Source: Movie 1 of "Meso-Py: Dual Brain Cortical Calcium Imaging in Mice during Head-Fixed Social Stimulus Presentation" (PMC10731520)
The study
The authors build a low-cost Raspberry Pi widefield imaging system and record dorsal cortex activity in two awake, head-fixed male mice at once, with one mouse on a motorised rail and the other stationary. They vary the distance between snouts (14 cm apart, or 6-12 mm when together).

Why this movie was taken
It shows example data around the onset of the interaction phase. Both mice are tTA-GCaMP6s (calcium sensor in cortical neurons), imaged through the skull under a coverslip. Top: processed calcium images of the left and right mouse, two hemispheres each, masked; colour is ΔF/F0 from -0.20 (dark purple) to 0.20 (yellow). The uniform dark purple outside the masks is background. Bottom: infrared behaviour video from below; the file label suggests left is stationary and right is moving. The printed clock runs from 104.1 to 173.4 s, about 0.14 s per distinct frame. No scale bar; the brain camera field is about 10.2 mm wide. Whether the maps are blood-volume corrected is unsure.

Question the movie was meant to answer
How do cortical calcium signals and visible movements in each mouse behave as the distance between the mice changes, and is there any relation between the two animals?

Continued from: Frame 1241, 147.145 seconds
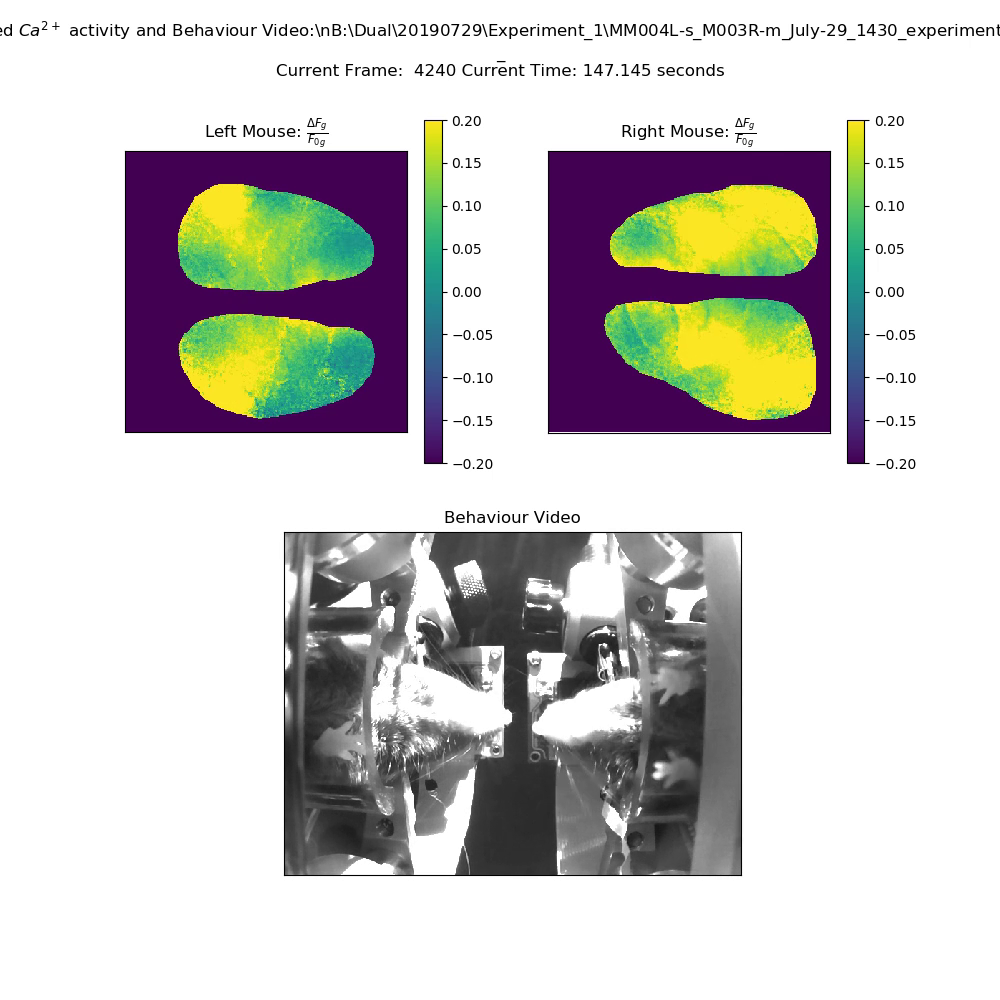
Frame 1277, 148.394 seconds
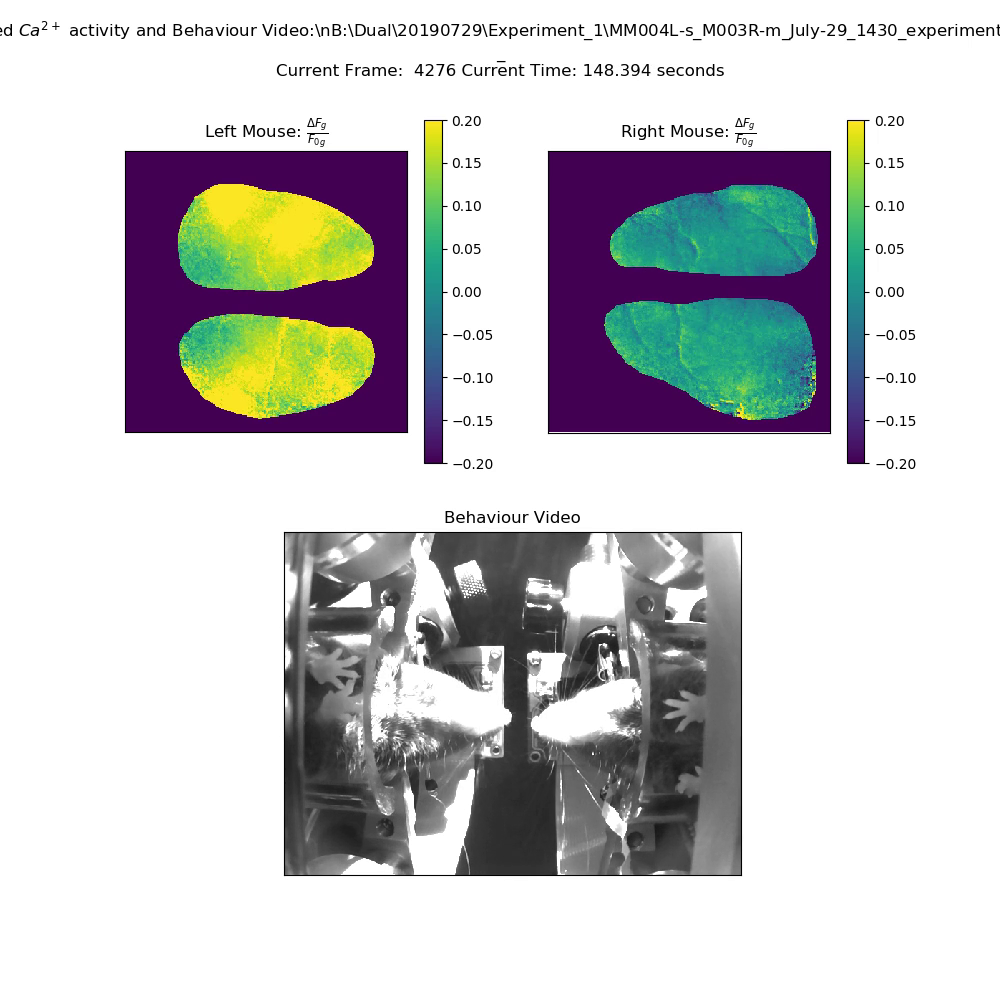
The two cortices now swap states. The partner reaches its near position at about 147.2 s, when its mounting plate stops advancing, and then settles. One forepaw still shifts at 147.6-147.7 s; both hold a splayed posture and the whiskers sharpen by about 147.8 s. Its near-saturated cortex falls to around baseline by 148.3 s, with central and posterior-lateral patches fading last. A fall over about a second fits neurons quietening and GCaMP6s decaying; the remaining vessel lines and edge speckle are probably not neuronal.

The stationary mouse's activity bottoms out near 147.4 s, then rises across both hemispheres from 147.6 s, nearing its peak by about 148.1 s. Unlike in its earlier limb bouts, the frontal poles join in fully while medial-posterior cortex stays lower. Its whiskers sweep forward around the partner's snout from 147.7 s while its paws shift, ending regrouped on one side behind the head. Whisker and face sensorimotor cortex, working with limb areas, could therefore produce this different map, as the mouse explores what has just stopped in front of it. Whisker touch is plausible but not resolved. With rail travel over, continuing transport vibration is a less likely cause, and the opposite trends argue against a common drive.

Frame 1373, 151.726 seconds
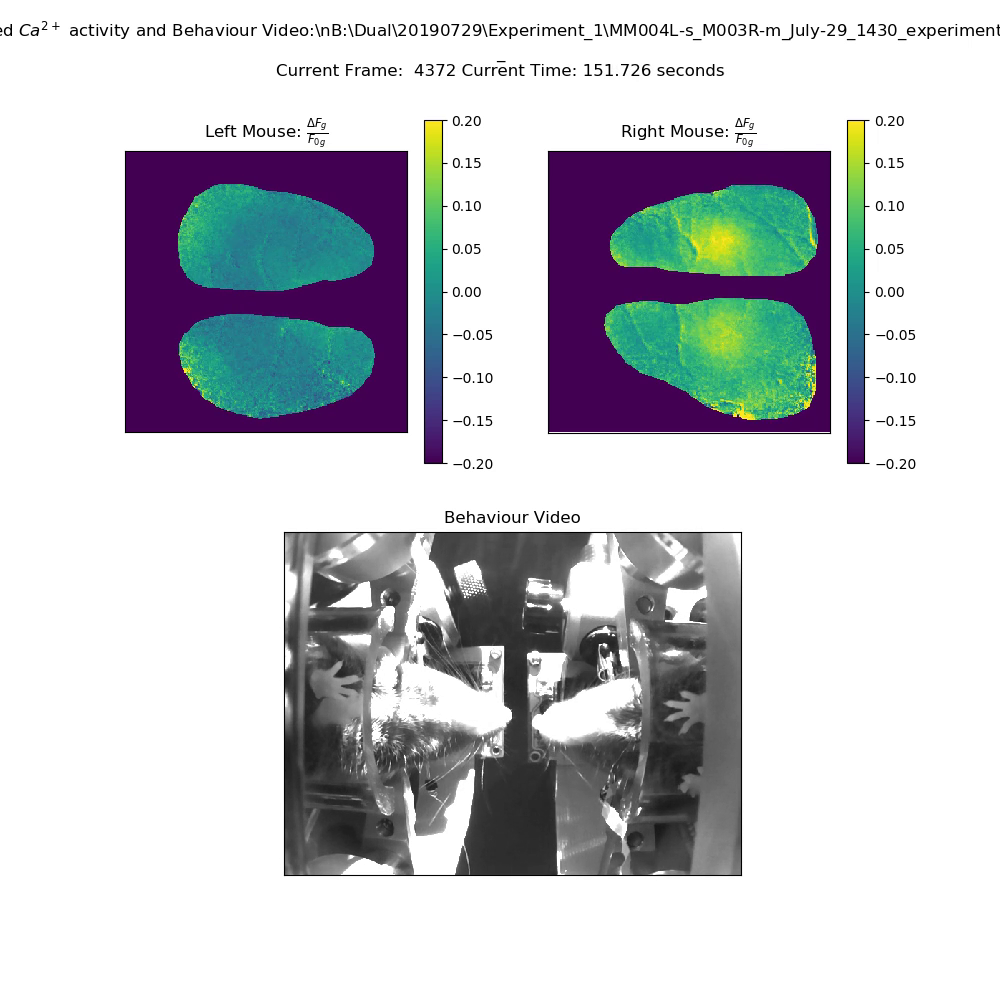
The stationary mouse's large activation ends within about a second although the partner stays close, so nearness alone does not hold its cortex active. By 148.95 s its central cortex has dimmed, leaving a posterior-lateral patch clearest in one hemisphere, and by 149.6 s both hemispheres are near baseline, consistent with neurons quietening and GCaMP6s decaying.

The partner then has a brief bout of its own. Its whiskers and face shift from 149.9 s, and nearly the whole cortex rises to about 8%, frontal and central areas first and posterior areas last; it fades by 150.8 s. This is broader than the frontal-lateral activations at rest. The stationary mouse moves next, with whisker and body shifts at 150.3 and 150.9-151.3 s, and a weak, mainly posterior-lateral rise peaks near 151.3 s and recedes.

From 151.2 s a different activation grows in the partner: paired, filled patches in medial-central cortex, strong by 151.7 s. Its face and whiskers are moving but the forepaws remain splayed with little displacement, so hindlimb or trunk sensorimotor areas, engaged by a body movement out of view, are likely. Their focal symmetry favours neuronal activity over brain motion.

The whisker fields overlap, so touch is plausible but unresolved. Activity that alternates between the animals is compatible with independent movement bouts and does not establish turn-taking.

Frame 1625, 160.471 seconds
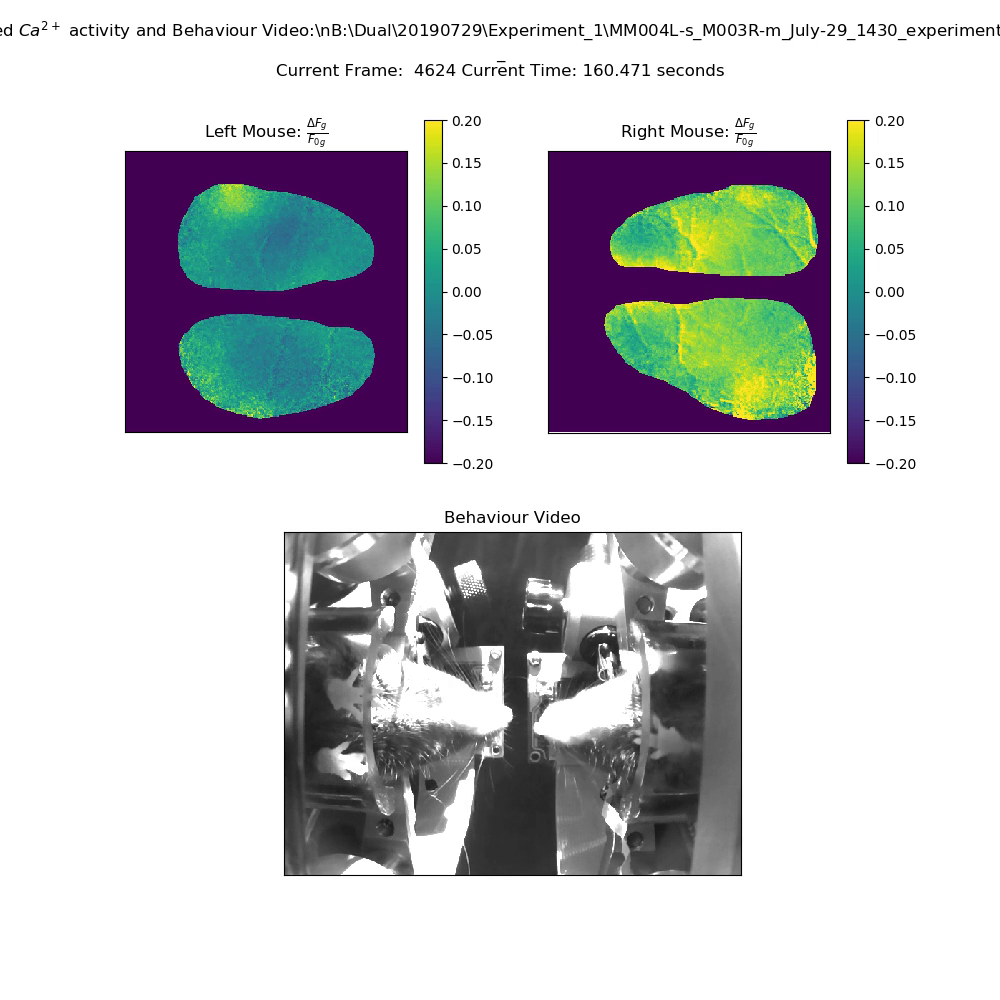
The two mice remain close, and besides separate bouts they now share two brief ones. The partner's activity spreads posterior-laterally as a forepaw shifts near 152 s and is gone by 153.3 s; both cortices then stay near or below baseline. At 155.5-156.1 s the stationary mouse swings a forepaw into a new posture, and its central and posterior cortex rises to about 5% in both hemispheres while the partner's central cortex stays low, so this bout is its own.

The next two are nearly simultaneous. The partner's whiskers and face move at 157.1 s and its cortex rises by 157.3 s, most posterior-laterally; the stationary mouse's face and whiskers move from 157.3 s and its cortex rises at 157.4-157.6 s, with vessel lines and a posterior focus. The pair repeats at 158.25-158.9 s, again with the partner leading. Their whiskers overlap in the gap, so one mouse's whisk may touch or otherwise alert the other, but a shared sound or vibration could also trigger both.

From 159.2 s the partner's forepaws sweep inward and its cortex becomes broadly active, with lateral-posterior highs and lower frontolateral areas by 160.5 s; vessels again suggest some brain motion or blood-volume change. The stationary mouse, whose forepaws are still but whose face and whiskers twitch at 160.0-160.2 s, shows a compact patch, about 1 mm wide, in posterior-lateral cortex of one hemisphere and a fainter counterpart in the other. Whisker, auditory or visual input fits, as does its own whisking.

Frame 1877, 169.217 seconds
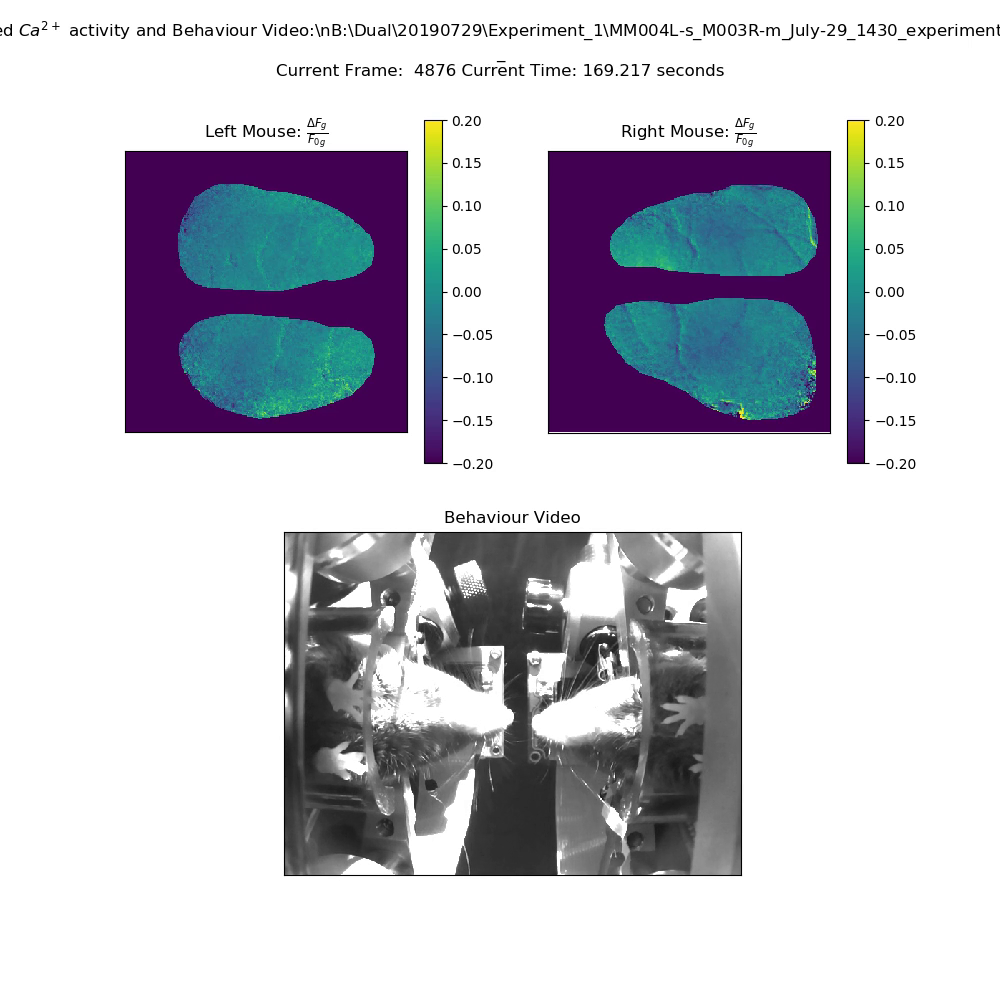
The partner's cortex goes through another large activation and then falls quiet, while its neighbour responds mainly in posterior-lateral cortex. In the partner, central and posterior-lateral areas of both hemispheres are saturated at 161.9 s and central patches remain high at 163.4 s, as its forepaws repeatedly leave and re-enter view. The signal is only mildly positive by 165.0 s, when a forepaw is splayed again, and below baseline by 167.7 s. Limb, trunk and face movement plus arousal probably drove the rise; blood volume may deepen the late dip.

The stationary mouse's posterior-lateral patches are bilateral, peak at about 15% near 162.7 s and fade by 164.9 s, when the partner settles. Its forepaws keep their posture, but its face and whiskers twitch at 160.9, 161.6, 162.7 and 164.1 s, close to the patches' own peaks. It may be sensing the partner by sound, sight or whiskers, but its own whisking cannot be separated from this.

Brief twitches follow in both animals, the partner leading by 0.1-0.3 s at 166.3 and again at 168.1 s, when both cortices rise weakly to about baseline; the stationary mouse's rise is largely vessel-shaped. By 169.2 s both are again near or below baseline despite close snouts and fanned whiskers, so proximity does not sustain activation. The grainy one-sided frontolateral remnant is weak evidence for new firing.

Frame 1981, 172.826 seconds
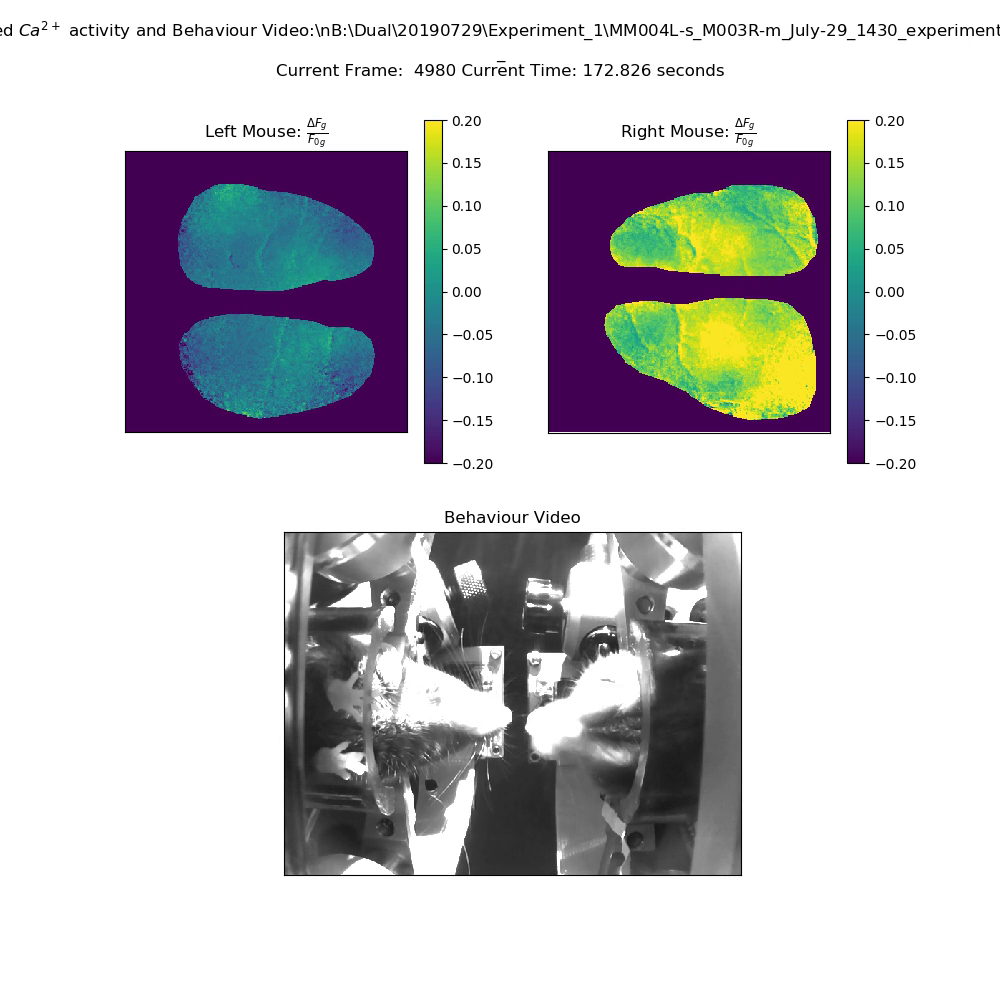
The partner launches another vigorous movement that recruits most of its cortex, while its close neighbour stays largely quiet. A small exchange comes first. The stationary mouse's whiskers and facial fur shift from 170.9 s, with still forepaws, and paired posterior-medial areas rise by 171.0 s and are mostly gone by 171.6 s. This resembles the posterior-medial activation during its early twitch, so retrosplenial or medial visual cortex engaged by an arousal-related twitch is plausible. The partner's face moves at 171.2 s and its cortex rises weakly to baseline.

The partner's large bout begins with its limbs. A forepaw blurs at 171.85 s and both paws reposition between 172.0 and 172.4 s; its medial-central cortex climbs in both hemispheres from 172.0 s, reaching about 9% by 172.3 s. The rise therefore follows or accompanies visible paw movement, and limb feedback is a sufficient explanation. At 172.7 s a pale, blurred mass covers the snout, probably paws brought to the face, as in grooming. By 172.8 s central and posterior-lateral cortex approaches saturation, fitting limb and face feedback plus arousal, although blood volume or brain motion may contribute.

No comparable large response follows in the stationary mouse by 172.8 s; its paws and whiskers are still and its cortex is below baseline, again tying the largest activations to each animal's own movement.

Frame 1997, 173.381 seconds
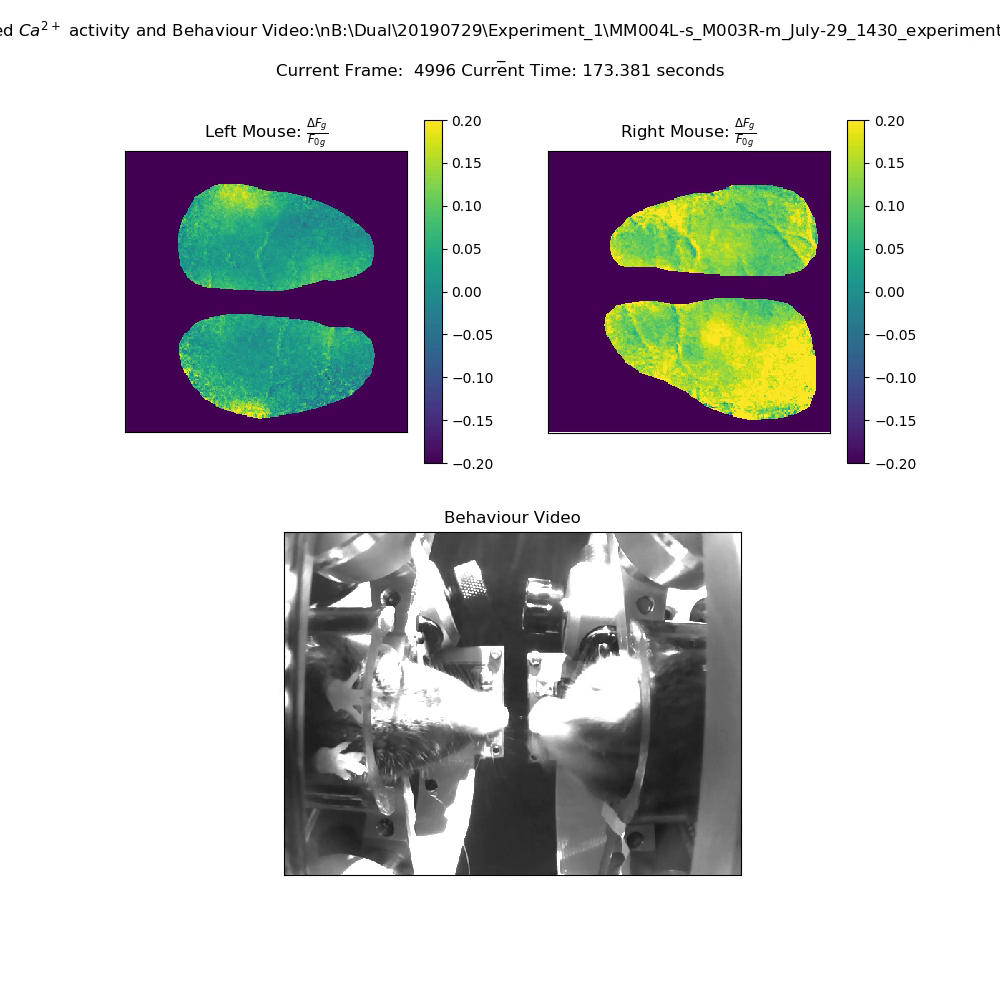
The partner's movement continues and now recruits its frontal cortex too, while the stationary mouse begins to twitch and develops a localised response. One of the partner's forepaws drops behind its head at 172.97 s, then a pale, blurred mass covers its snout again through 173.4 s. This return toward the face supports grooming-like strokes, though individual strokes are unresolved. Activity spreads from central and posterior cortex into frontal and lateral areas by about 173.1 s, fitting orofacial and forelimb motor cortex joining limb and face feedback. Central cortex then dims slightly; vessel lines still warn of brain motion or blood-volume change.

In the stationary mouse, paired posterior-lateral patches climb steeply from about 173.1 s to 7-8% at 173.4 s, against a weaker rise from below baseline across both hemispheres. Its forepaws keep their posture but shift slightly, its facial fur moves from 173.2 s and its whiskers lose sharpness from 173.1 s, so its own whisking and twitching accompany the response. Similar patches accompanied the partner's activation near 162 s, also alongside its own face movements. It may be sensing the partner by sound, sight or whiskers, and the partner's paws moving at the mouth of the gap could brush its whiskers, but self-movement explains the patches equally well. Two overlaps cannot establish coupling between the brains.

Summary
Neurons across each mouse's dorsal cortex, reported by GCaMP6s, activate in brief bouts lasting about a second to a few seconds and then return toward baseline. Two broad types recur. Large central-to-posterior activations accompany the mouse's own movement, usually starting with a whisker sweep or facial twitch and growing with forepaw movement; limb, trunk and whisker feedback probably combine with arousal. Smaller frontal and lateral activations occur while the paws are still and, in the stationary mouse, often while the whiskers barely move, so resting activity or unseen sniffing or licking fits better than vigorous whisking.

The stationary mouse twitches at 106.5-107.3, 116 and 118 s, then has large movement-linked bouts at 123.3 and 127-130.5 s while its partner is still distant and responds at most weakly. Frontal-lateral bouts follow in both mice (133-141 s), only partly aligned. After a shared lull (143.1 s), the stationary mouse bursts at 143.4 s, the partner's whiskers blur about half a second later and its cortex follows at 144.2 s; both near saturation by 145.5 s. They swap states by 148.4 s, after the partner stops at about 147.2 s. Separate bouts, brief paired twitches (157.1-158.9, 168.1 s) and quiet periods follow, ending with the partner's vigorous, grooming-like movement (172.7-173.4 s). Vessel-shaped signals show that haemodynamics or brain motion also contribute.

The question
The movie answers this partly. It clearly supports a link between each mouse's cortical activity and its own movement: across the recording the stationary mouse's mean cortical signal correlates with its own face and paw movement (r about 0.75), and each large bout coincides with visible movement. Distance has no simple effect. Large activations occur before touch is possible (128.4 s), while both cortices can be quiet as the snouts approach (143.1 s) or stay close (169.2 s).

The relation between the animals remains unresolved. Fluctuations over a few seconds correlate weakly between the two cortices (r about 0.2-0.4), but this is already present while they are apart and is not stronger once together (about 0.1-0.3). Their activity overlaps at 145.5 s but is opposite at 148.4 s. Whiskers overlap in the gap by 145.5 s, but contact is never resolved. Only one approach is shown, and shared rail noise, arousal or chance could explain the overlaps.

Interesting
1. Once together, the mice often twitch in quick succession. Seven of the partner's eleven detected movement onsets after 149 s are accompanied or followed within 0.6 s by one in the stationary mouse (for example 157.14 and 157.28, 168.11 and 168.24 s). A whisk may touch or alert the neighbour, or one sound may trigger both; whisks and body twitches can be sound-triggered in mice (PMC13326863). Confidence is low to moderate: few events and a chosen threshold. Trimmed whiskers, a barrier and sound recording would test this.

2. The stationary mouse's paired posterior-lateral patches accompany its partner's activity near 162 s and at 173.4 s. It may be sensing its partner, but its own face and whiskers twitch close to the patches' peaks, so confidence is low. Mapping sensory areas and modelling both animals' movements over many trials would separate the two.

3. The stationary mouse's mid-lateral and frontolateral areas activate at different times (138.8, 140.2, 140.8 s) while paws are still and whiskers nearly so. Face sensory and motor cortex may be engaged separately, perhaps spontaneously. Confidence is low to moderate. High-speed face video, sniff recording and blood-volume-corrected imaging would test this.

